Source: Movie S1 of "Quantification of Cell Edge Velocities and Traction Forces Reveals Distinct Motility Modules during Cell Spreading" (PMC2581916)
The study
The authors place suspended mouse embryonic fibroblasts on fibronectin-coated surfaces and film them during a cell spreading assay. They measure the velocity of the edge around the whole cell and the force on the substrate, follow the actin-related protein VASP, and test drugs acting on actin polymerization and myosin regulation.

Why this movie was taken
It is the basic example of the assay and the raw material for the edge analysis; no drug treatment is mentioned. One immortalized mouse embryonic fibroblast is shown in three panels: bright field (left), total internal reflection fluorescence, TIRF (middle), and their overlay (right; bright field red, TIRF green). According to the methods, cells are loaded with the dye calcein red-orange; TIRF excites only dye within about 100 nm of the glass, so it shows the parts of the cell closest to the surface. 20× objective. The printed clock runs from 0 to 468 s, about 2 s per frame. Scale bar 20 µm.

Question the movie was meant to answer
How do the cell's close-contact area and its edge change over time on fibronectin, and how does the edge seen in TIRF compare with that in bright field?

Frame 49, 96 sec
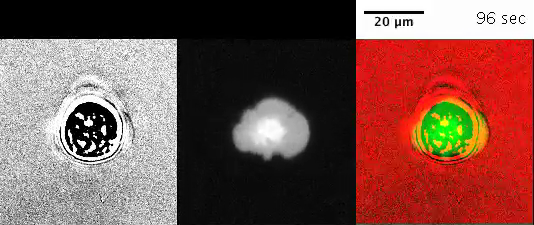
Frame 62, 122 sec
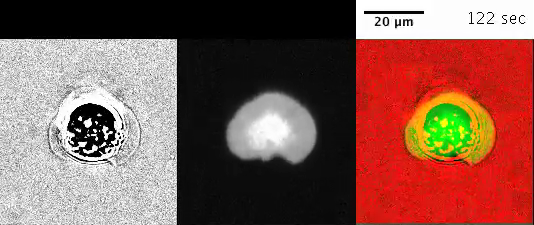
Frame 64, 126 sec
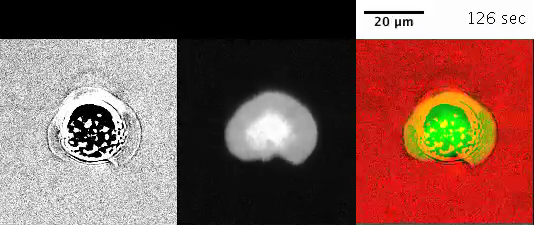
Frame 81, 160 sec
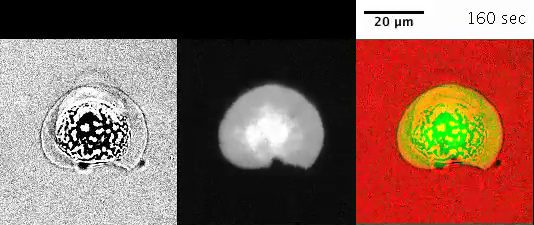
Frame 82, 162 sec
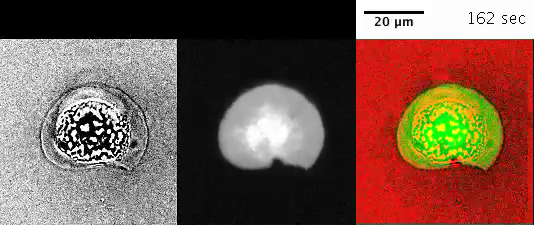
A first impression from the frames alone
A healed seam between two early lobes seems to return minutes later as the flat, slightly concave shoulder. Seen: at about 66-92 s the fast front consists of rounded lobes with dents between them. The dent between the leading-end lobe and this flank lobe closes into a smooth arc by about 106-122 s. From about 240 s a straight, then slightly concave shoulder forms in roughly the same direction from the cell centre and lasts to 468 s. Angles were judged by eye. The notes describe the dent and the shoulder separately and do not link them. Inference: junctions between separately started protrusions may stay weaker in adhesion or actin, invisible while assembly is strong and exposed when the edge slows. The cleft could then be the extreme case of the same rule. Coincidence is a real alternative with one cell and few lobes.

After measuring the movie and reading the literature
Healed early dent and late shoulder don't match
In one spreading fibroblast, the dent between two early bulges filled in and ended rounded, while the flat shoulder seen minutes later formed about 20 degrees away, so there is no good evidence that the old junction came back.

What could not be tested comes first. The proposed rule needs many cells and labels for adhesion and actin. There is one cell here, no such labels, and 0 of 5 other movies follow a whole outline from early lobes to the late phase in a second cell. Only the geometry can be judged.

A rounded fibroblast on fibronectin spreads with a fast, lobed front that smooths out and then slows. The first reader suggested that a dent between two lobes heals and returns as a flat shoulder. Both shapes are real, though only one or two pixels deep. The place differs.

From edge outlines in all 235 frames, the dent lies at 36-42 degrees and the shoulder at 62-67 degrees. The frame-to-frame scatter is about 2 degrees or less, and three thresholds agree. The size of the gap depends on the chosen centre, 12 to 42 degrees. Following the edge along its normals, the dent ends at 45-46 degrees. At 162-172 s two shallow dips coexist at 43 and 70 degrees; then the old site becomes rounder than a circle while the new one deepens. The heaviest smoothing hides the coexistence, so the firmer evidence is the final state: curvature 1.16-1.34 at the former dent and 0.19 at the shoulder. Movie S2, the same cell, agrees up to 420 s but gave no dip at 468 s.

Of three healed seams tracked forward, two are convex late, including the one in the finding. The third, at 159 degrees, lies near a shallow late minimum in most settings. This counts against a flat denial that seams ever flatten. But the late edge carries many small minima, and rotated positions score as low or lower in 50-90% of cases; the same method does find the lower cleft early and late. A correlation at a 20-30 degree lag also runs the other way from my reading, but was found by scanning lags.

The simpler account is that protrusion fills the dent, and a nearby stretch later stalls (4.1 against a median of 9.5 nm/s at 228-300 s) while the top advances. Why it stalls is unknown. The paper describes late spreading as a mixture of quiescent, contracting and protruding regions, and plots this cell in Figures 1, 2 and 4. Neither it, in the passages read, nor PMC9033267, links dents to shoulders. For this cell the claimed return is not supported; in other cells it is untested.

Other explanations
1. Weak-seam memory as proposed (about 4%). For: same quadrant; 1 of 3 tracked healed seams (159 deg) sits near a shallow late minimum. Against: the seam named in the finding is convex late, as is the 127 deg seam (2 of 3); rotated positions do as well or better (0.50-0.90). The late edge has about 8-10 fine minima outside the cleft, so one hit is expected by chance.
2. A seam that moves sideways by 20 deg (about 5%). For: offset 12-42 deg depending on centre; the late minimum wanders from 69-71 to 62-65 deg; at the coarsest smoothing the handover looks like a jump from 48 to 65 deg without coexistence. Against: the early minimum goes from 49 back to 44 deg before the new one takes over, two coexisting minima at finer smoothing.
3. Chance proximity, which the main account accepts. Rotation puts one of three dents within 24 deg of the shoulder in 37% of cases; mean distances p = 0.77 and 0.49; correlation of early and late curvature -0.40 at zero lag, but +0.49 and +0.65 at lags of 20 and 30 deg. Few features, so these tests are weak.
4. Imaging artefact (about 2-3%): thresholds agree, bright field shows the edge; but dents are only 1-2 px deep.

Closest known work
PMC2581916 (opened): nearest; same cell, describes mixed edge behaviour in late spreading; does not treat lobe junctions. PMC9033267 (opened, passages): in HL-60 cells, small edge fluctuations relax toward the mean shape; similar to a dent filling in, but other cells and a faster, finer scale. PMC10482382 and PMC5923236 (abstracts only): curvature-dependent edge organisation, and heterogeneous protrusion along an edge. Six searches gave no title or abstract describing healed lobe junctions that return; absence there is not proof. Left as new: nothing supported, only the untested idea.

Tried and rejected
Lagged correlation (0.49 at 20 deg, 0.65 at 30 deg) could suggest a sideways-shifted memory; rejected because the lag was chosen after scanning, the value falls to 0.00 at 40 and -0.49 at 50 deg, and there are few features. The 159 deg seam near a late dip: kept as counter-evidence, not as support for the rule. The TIRF dark spot behind the closing dent (frames 49-61, 33-49 deg): perhaps an internal trace, not followed later, identity unknown. Movie S3: some early dents heal; two, near 90 and 122 deg, persist at frame 124; no late phase. My first draft said both upper-left seams end convex; a check corrected this to one of the two.

